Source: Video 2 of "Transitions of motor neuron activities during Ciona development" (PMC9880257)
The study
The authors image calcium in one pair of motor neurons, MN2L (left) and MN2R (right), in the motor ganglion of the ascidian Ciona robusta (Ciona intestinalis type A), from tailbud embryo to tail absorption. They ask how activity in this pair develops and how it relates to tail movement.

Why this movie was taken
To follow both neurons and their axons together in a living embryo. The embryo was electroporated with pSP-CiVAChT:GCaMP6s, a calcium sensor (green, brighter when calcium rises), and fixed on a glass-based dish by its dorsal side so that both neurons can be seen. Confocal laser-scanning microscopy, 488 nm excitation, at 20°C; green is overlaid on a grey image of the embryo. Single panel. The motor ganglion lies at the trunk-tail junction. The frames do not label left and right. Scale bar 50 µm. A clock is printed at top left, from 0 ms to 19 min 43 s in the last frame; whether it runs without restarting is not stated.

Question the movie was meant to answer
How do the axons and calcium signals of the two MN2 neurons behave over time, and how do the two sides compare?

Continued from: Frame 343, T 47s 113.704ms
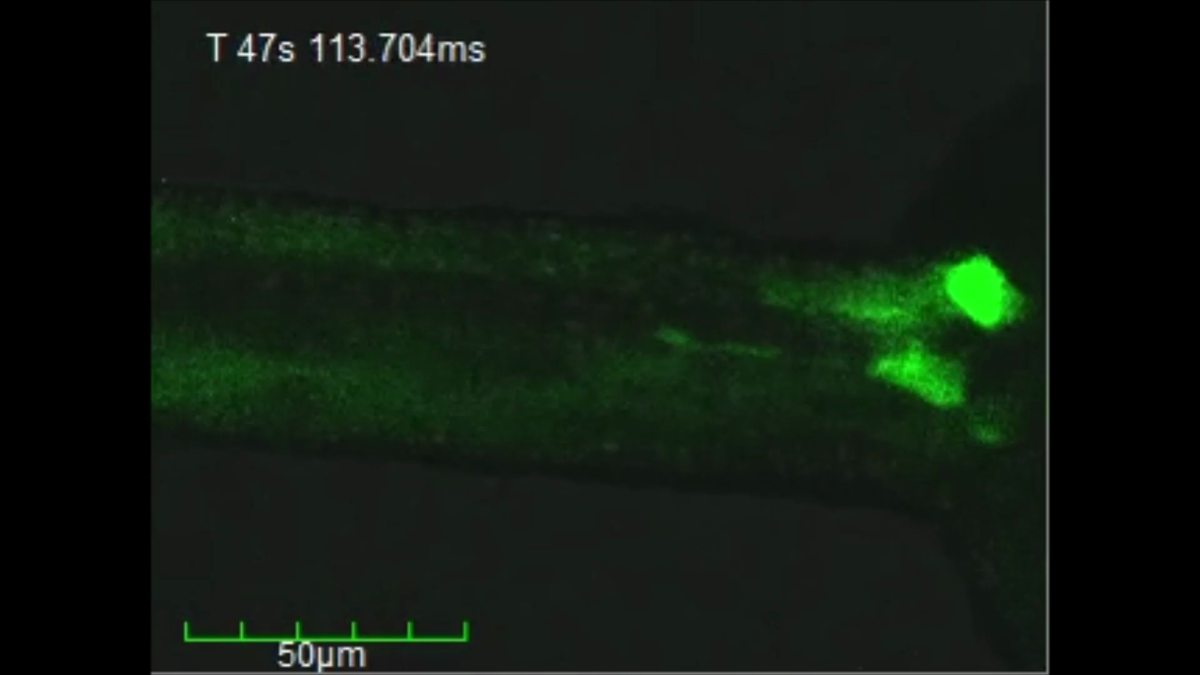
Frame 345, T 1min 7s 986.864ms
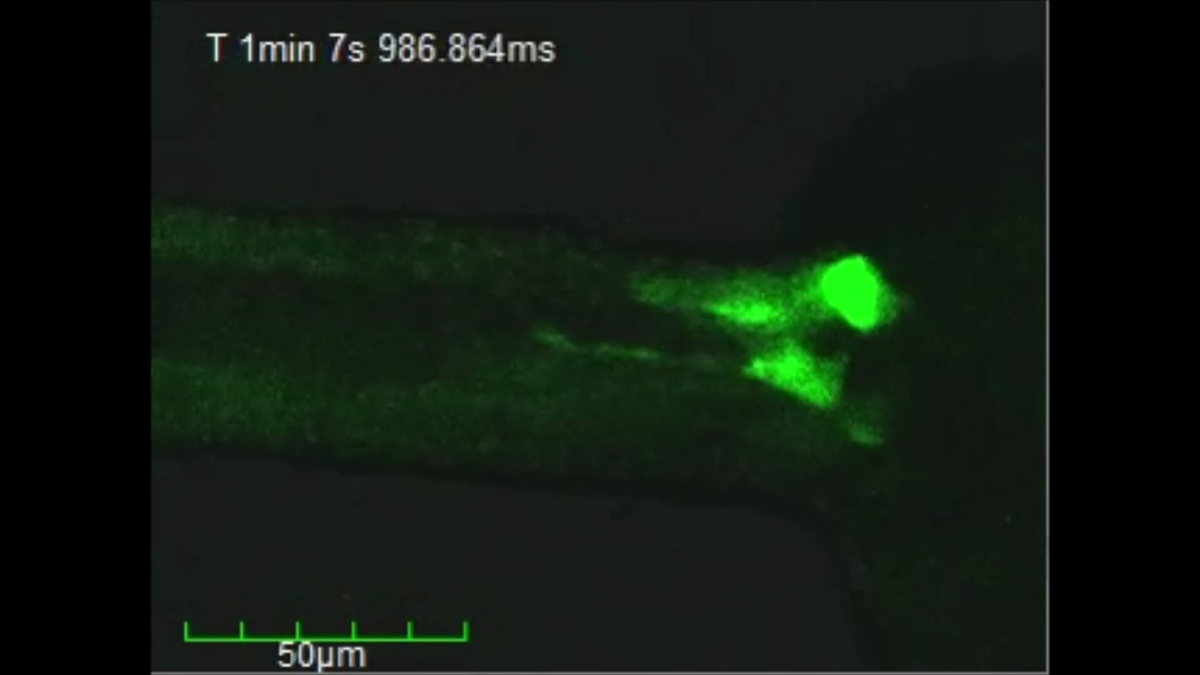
Both motor neurons look somewhat brighter, but the pair shows no clear flare like the earlier ones. On the brighter side, the midline-facing patch sharpens into a spindle about 10 µm long, tapering tailward, while the haze around it changes much less. The opposite neuron's cell body also brightens, and its axon shaft can be followed more continuously back toward it. A modest calcium rise shared by both sides is possible and would resemble the overlap at 42 min 45 s. A better focal plane is at least as likely, because the spindle and axon become sharper while the diffuse signal along the tail weakens.

The spindle supports a distinct MN2-like cell body overlapping dimmer labelled tissue. Its return also argues that its earlier fading was at least partly focal.

The embryo's neurons, axon and trunk outline have all moved about 23 µm together, without a tail bend, so this is repositioning rather than swimming or cell migration. The axon still reaches about 38 µm from its cell body. Another clock restart could hide a longer gap.

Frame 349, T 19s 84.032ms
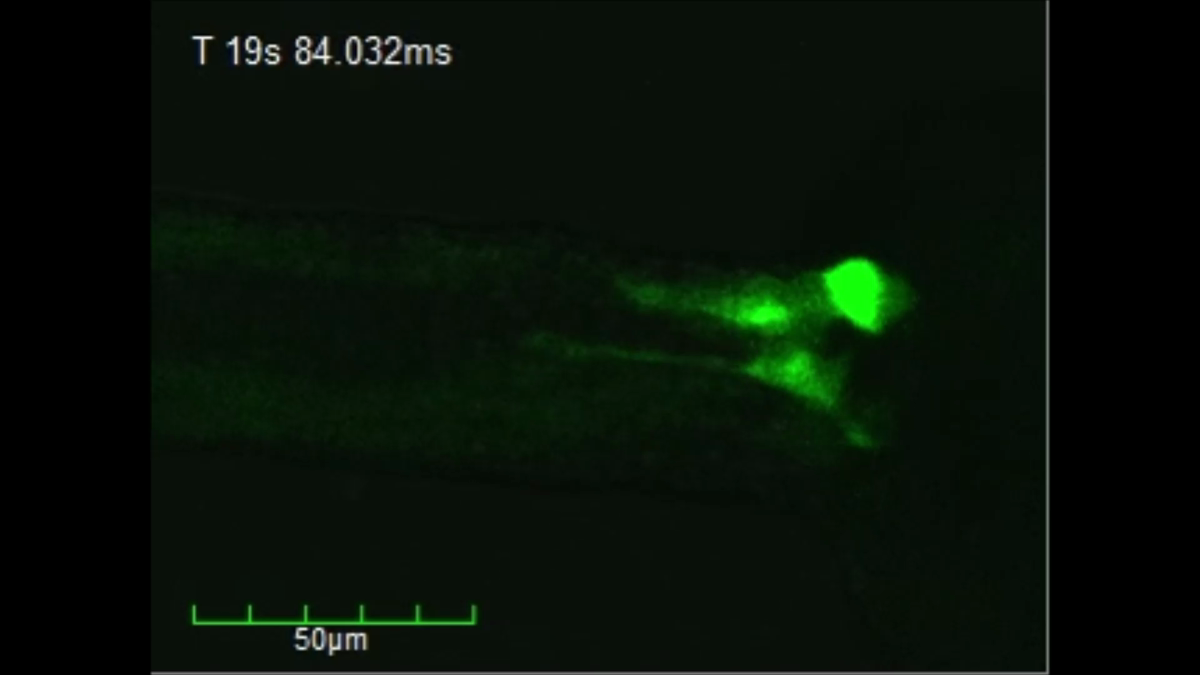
The dimmer motor neuron has had its turn. About a minute after the opposite side flared, its cell body rose to near saturation and its axon brightened out to the tip, probably as depolarization opened calcium channels along the cell. The rise took about 20-40 s, and the spindle across the midline dimmed slightly. This weakens the previous note's idea of a shared rise: the partner's earlier brightening was probably the start of its own flare. Here the two sides flare about a minute apart, like most earlier events, though one such sequence does not prove alternation.

The small spot trunkward of this neuron flared with it again and now appears joined to it by a faint bridge, so it is probably a short process of the same cell, though a coupled neighbour is not excluded.

After another clock restart the neuron is dim again, so its decay cannot be timed, and the darker image may exaggerate the drop. Its axon remains, at roughly 40 µm. Opposite, the spindle now tapers tailward for about 27 µm, possibly a young axon at last in focus. No tail bend accompanies the flare.

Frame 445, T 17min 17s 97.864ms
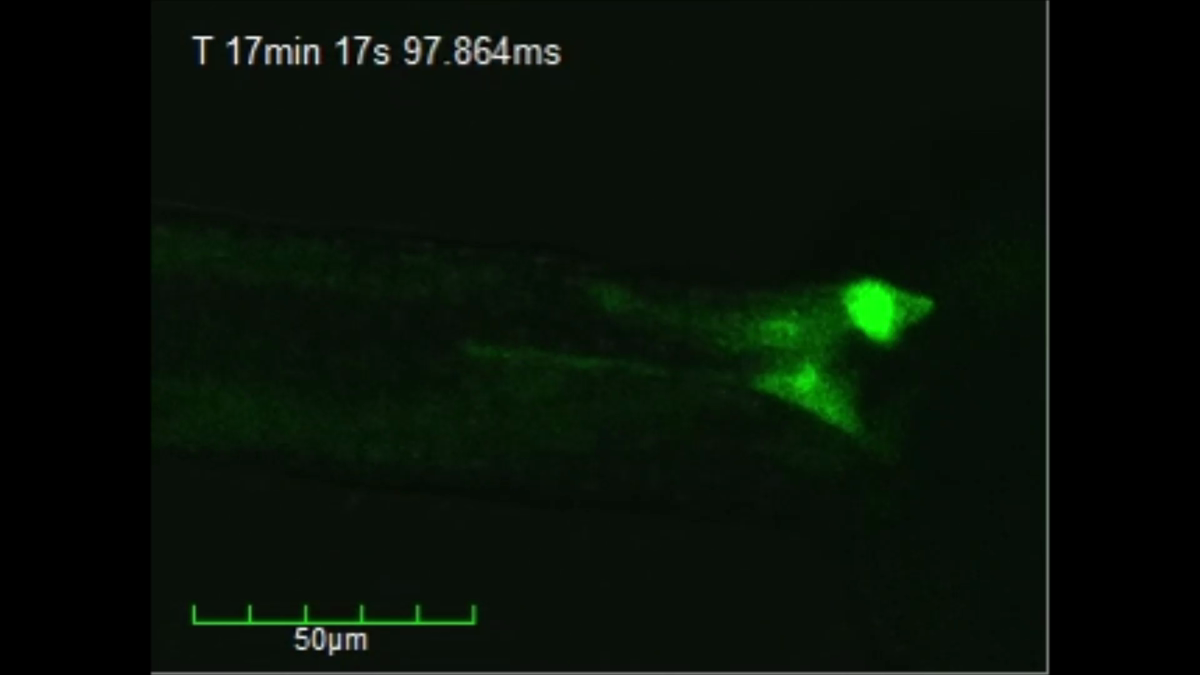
The dimmer motor neuron extends its axon steadily along the tail, from about 40 to 51 µm. Its tip advances in every part of the 17 minutes, near 40 µm per hour, close to the earlier 35 µm per hour. The growth cone therefore probably keeps a fairly constant pace when not paused. The shaft near the cell body fades, perhaps through thinning or lying slightly out of focus.

The clearest calcium event is now on the slower side: at 5 min 16 s its spindle more than doubles in brightness, its tapering process brightens too, and both settle over about 40 s. The dimmer neuron and its axon do not follow, having risen modestly by themselves at 41 s. So calcium enters along the young process on this side as well. Later it brightens only weakly, first at the process end at about 15 min, then in the spindle at 16 min 56 s.

Between these events the spindle dims gradually, through falling resting calcium, bleaching or focus, while its process reaches about 33 µm instead of 27 µm and bends away from the midline. This supports a slower-growing axon, although its blurred tip makes the gain uncertain.

The small trunkward process of the dimmer neuron fades within about 9 minutes as that cell body draws out toward it. The tail does not bend.

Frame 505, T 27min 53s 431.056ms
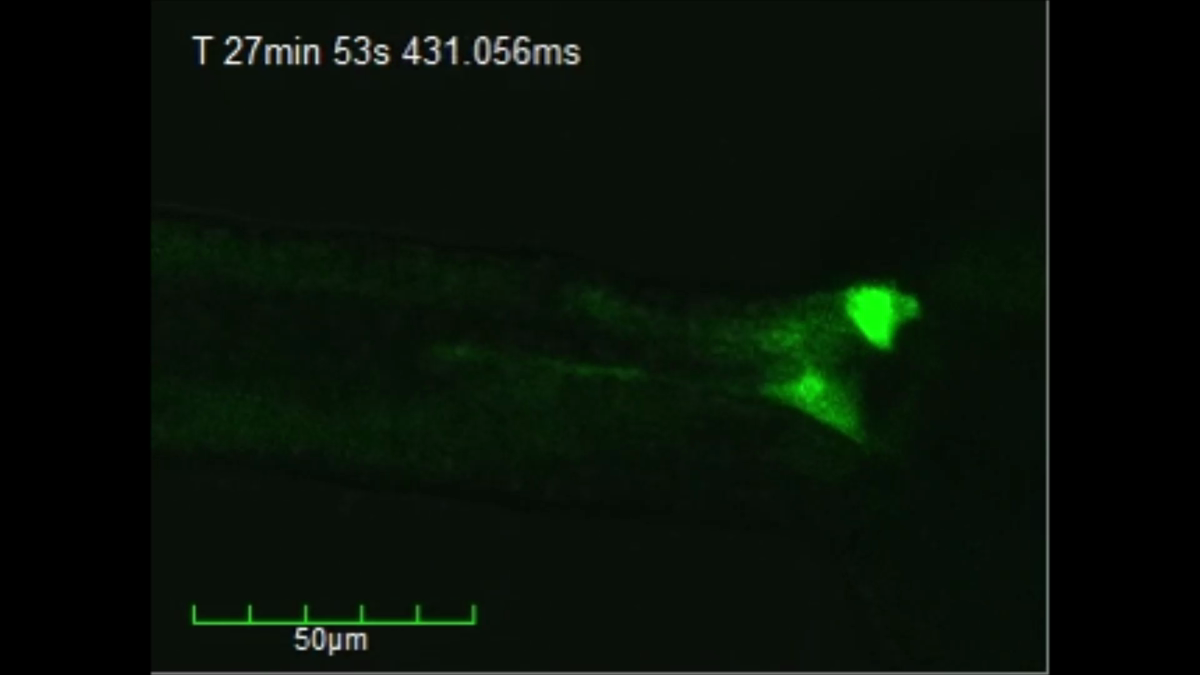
Both motor neurons fire while their axons grow, and the dimmer neuron's flares now move the tail slightly. The slower side flares first, at 19 min 24 s. The dimmer neuron follows at 21 min 32 s, when cell body and axon brighten out to the tip, again more weakly at 22 min 14 s and at 26 min 7 s; the slower side then rises modestly at 27 min 11 s. Each event is mostly gone within 21 s. With the dimmer neuron's three flares the tail outline shifts a few tenths of a micrometre, locally over 1 µm, toward the opposite side and returns. The slower side's flares bring no such shift. The axon is therefore probably already driving a weak muscle contraction, which would bow a held tail away from the shortening side, though both could share another trigger.

Its axon lengthens from about 51 to 59 µm, partly because the cell body shifts about 2 µm trunkward. The tip barely moves for the first five minutes, then gains most of its roughly 6 µm, so this growth cone probably pauses and surges around a mean near 35 µm per hour. Flares fall in both phases, so nothing shows that calcium drives the advance.

Across the midline the spindle fades into haze between flares, while the faint end of its process moves about 2 µm tailward.

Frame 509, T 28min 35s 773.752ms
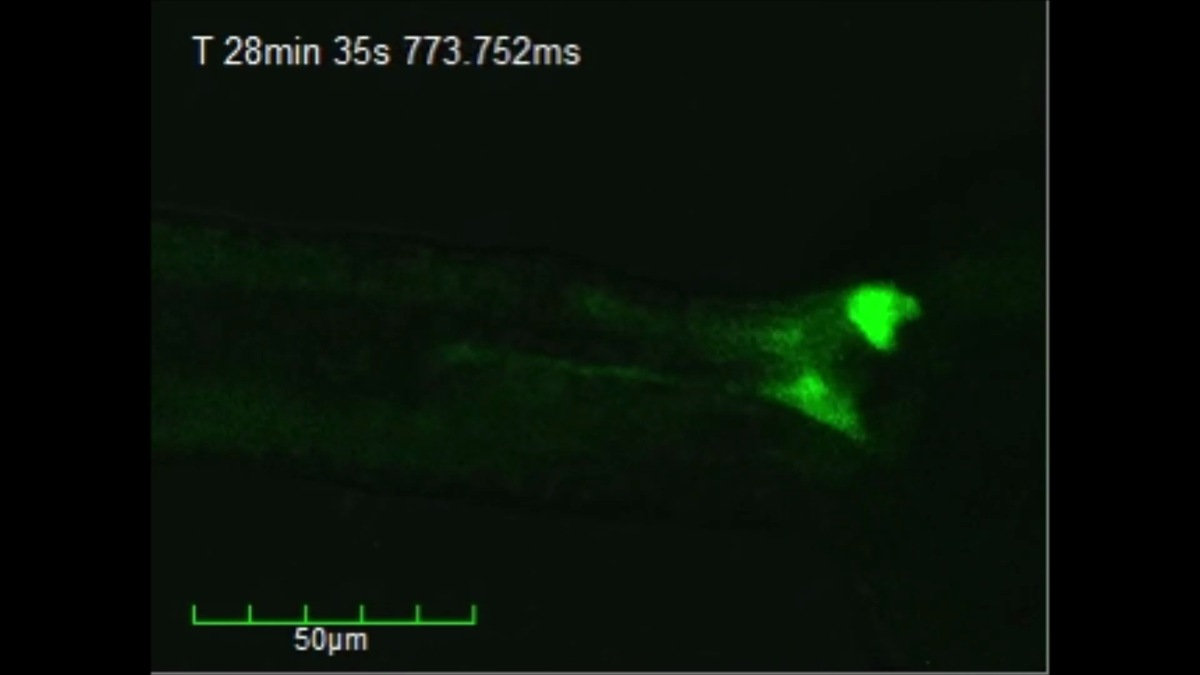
The dimmer motor neuron fires again, and this time the muscle probably answers. GCaMP6s goes from baseline to near saturation in the cell body within 21 s and returns close to baseline within another 21 s, as the cell presumably depolarizes, lets calcium in through voltage-gated channels, then repolarizes and clears it. The axon brightens with the cell body all the way to its tip, including the shaft that had almost vanished, so axon and cell body remain continuous.

During the flare the ganglion is pulled about 1.5 µm tailward and slightly sideways and then springs back; the silent trunkward cell moves too, so this is real displacement and not just brightening. The tail outline shifts by about 0.3-0.4 µm as well. Drift would hardly reverse within one flare, and the smaller shifts at this neuron's last three flares went the same way, so a weak muscle twitch fits best. It is too small to appear as a tail bend.

This flare comes about two minutes after the same neuron's last one, with the slower side's modest rise at 27 min 11 s in between and no clear matching rise now. One such exchange is too little to show alternation. The axon still reaches about 59 µm, with no clear growth.

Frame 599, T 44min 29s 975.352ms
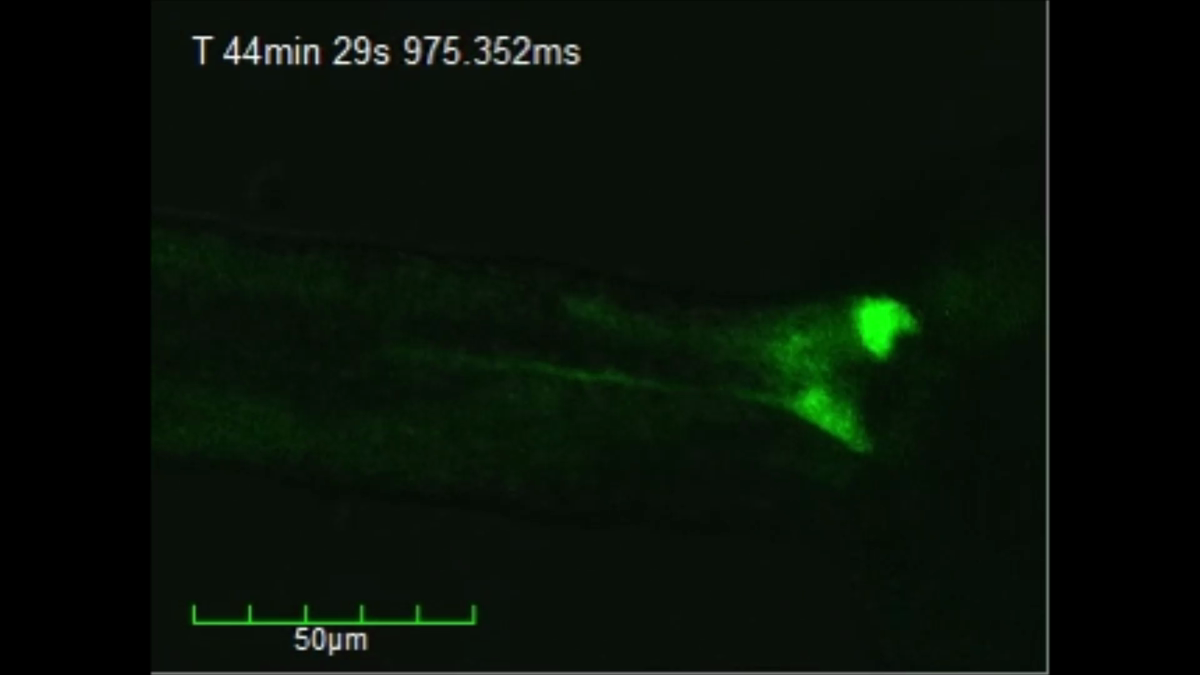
The dimmer motor neuron keeps extending its axon down the tail, from about 59 to roughly 70 µm, and keeps firing as it grows. Its tip advances about 7 µm in 16 min, near 25 µm per hour and somewhat slower than before, and the base of the axon moves 2-3 µm trunkward as the cell body shifts and narrows. It rises weakly at 33 min 11 s and more clearly, out to the axon tip, at 35 min 40 s and 38 min 29 s. The tail outline shifts 0.2-0.4 µm toward the opposite side each time and returns, as with its earlier flares, so a weak muscle response remains likely. Repeated flares have not speeded the growth cone up.

The slower side then takes over. It brightens modestly at 41 min 40 s, chiefly along its distal process, and strongly at 43 min 26 s, when patch and process light up together while the opposite axon hardly changes; both events are over within 21 s. The tail does not shift with these, so this side probably does not yet drive its muscle detectably. Its process advances by at most about 2 µm, so outgrowth remains unequal. The haze at its base contracts into a patch beside the midline, perhaps a cell body changing shape or depth. No overt tail bend occurs.

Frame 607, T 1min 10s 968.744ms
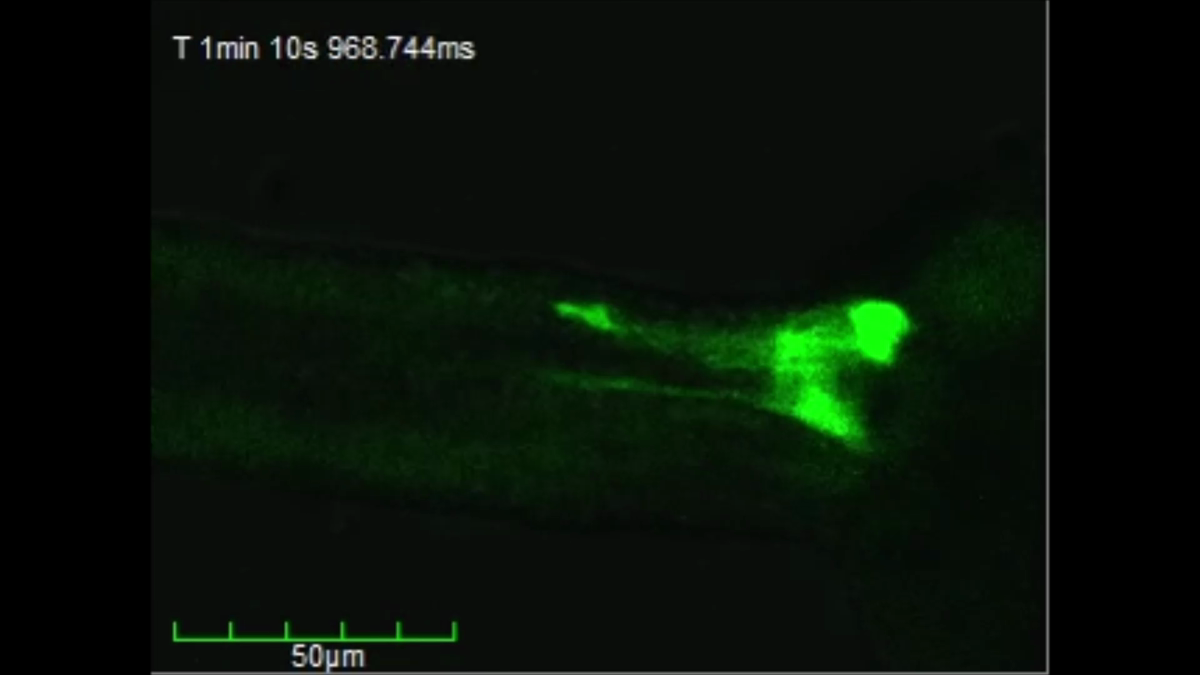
The two sides of the motor ganglion brighten together, but this is probably not a shared calcium transient. After another clock restart both stay fairly steady for about 50 s; then within 21 s both cell bodies and both tailward processes become about twice as bright. The hazes in the tail and trunk, far from the neurons, rise almost as much, by 1.7-1.8 times, so a change in overall image brightness explains most of it. At most a small calcium rise remains, mainly on the slower side, whose patch and process gain slightly more than everything else.

The clearer gain is on that slower side, already before the brightening. Its process now ends in a sharp, bright swelling about 11 µm long, roughly 42 µm from the midline-facing patch and linked to it by faint strands. Because the patch and process flared together at 43 min 26 s, this is probably a real axon with a growth cone, though a separate labelled cell is not excluded.

The opposite axon is now traceable for only about 46 µm, against about 70 µm before the restart. Its end fades without a retraction bulb, so a focal shift toward the partner is more likely than retraction. The tail does not bend.

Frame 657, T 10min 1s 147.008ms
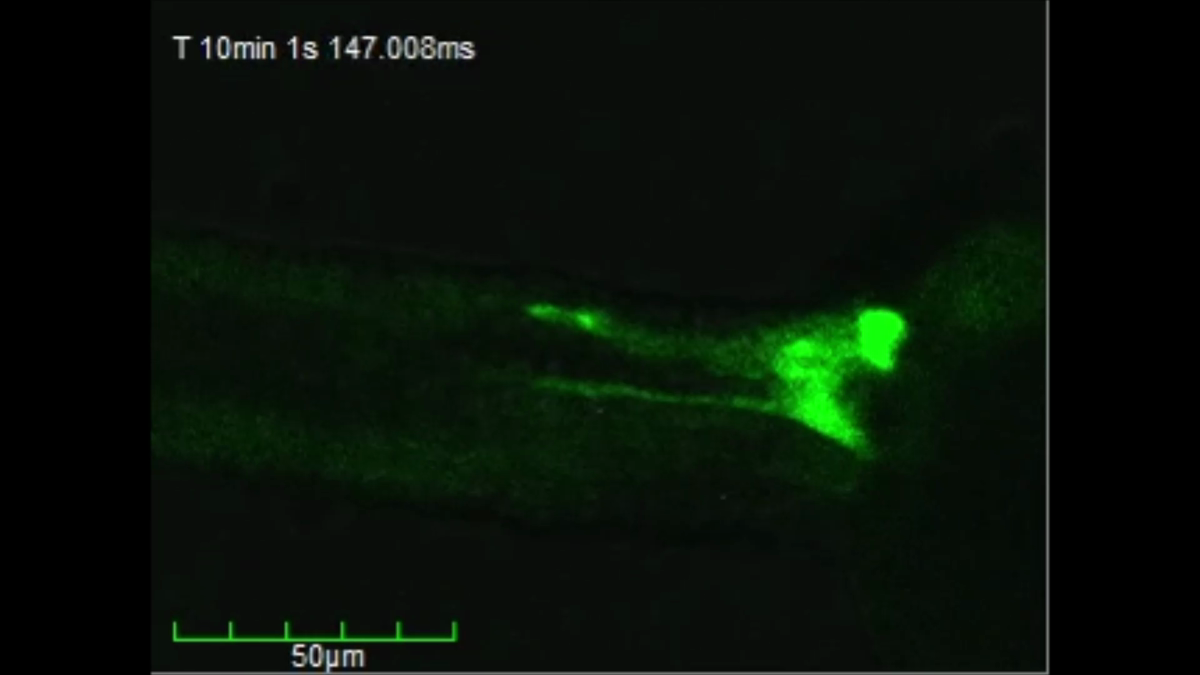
The slower side is now clearly extending its axon, which strengthens the reading of its bright distal swelling as a growth cone. The tip advances about 4-5 µm in 9 min while the ganglion stays in place, near 30 µm per hour. About half of this comes in the first three minutes and the advance then slows almost to a stop. The swelling also stretches into a thinner lead with a bright bead behind it, as if growth-cone material were being consolidated into shaft, presumably by microtubules entering from behind.

Both neurons fire meanwhile, close together but not at once. The midline-facing patch and its process brighten at 2 min 36 s and the patch again at 3 min 39 s; 21 s after the second, the opposite neuron flares and its axon brightens by more than half, while the patch is already fading. Such a short lag could reflect weak coupling, but one pair of events could be chance. At 7 min 54 s the slower side's growth cone brightens briefly with little change in its patch, perhaps a local calcium rise. The trunk and tail hazes stay steady through these.

The opposite axon remains traceable for about 46 µm with no measurable advance, but its true tip may lie out of focus. The tail does not bend.

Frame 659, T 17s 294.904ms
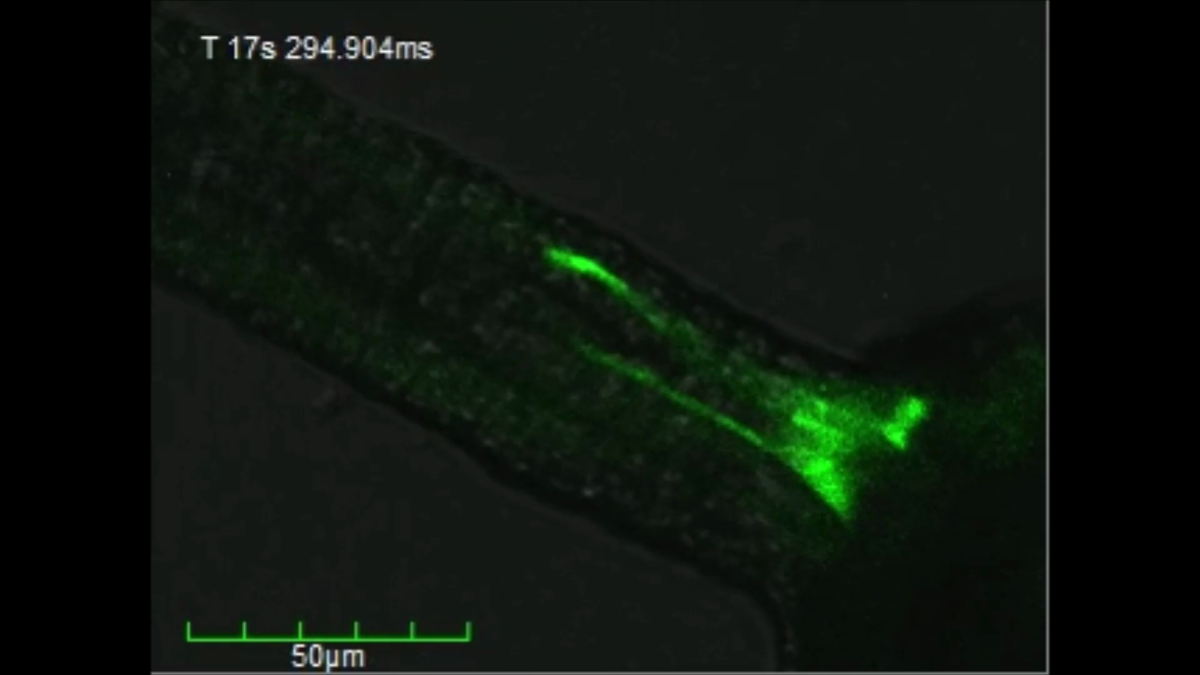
The slower side keeps extending its axon: its tip now lies about 56 µm from the midline-facing patch, against about 49 µm before the clock restarted. The gap has no known length, so the rate cannot be calculated. The former bead and thin lead have become one smooth bright stretch that grades into a fainter shaft reaching almost back to the patch. This supports a single axon and weakens the idea of a separate labelled cell, and probably reflects growth-cone material settling into shaft.

The opposite axon can be followed for only about 40 µm and fades without a sharp end or bulb, so focus is again likelier than retraction from its earlier length of about 70 µm.

The trunkward cell has left saturation and shrunk to a branched remnant, through a different focal plane or lower resting calcium. Neither MN2 shows a clear flare. The tail and ganglion have turned together by roughly 15-20°, which fits repositioning of the embryo better than a muscle-driven tail bend.

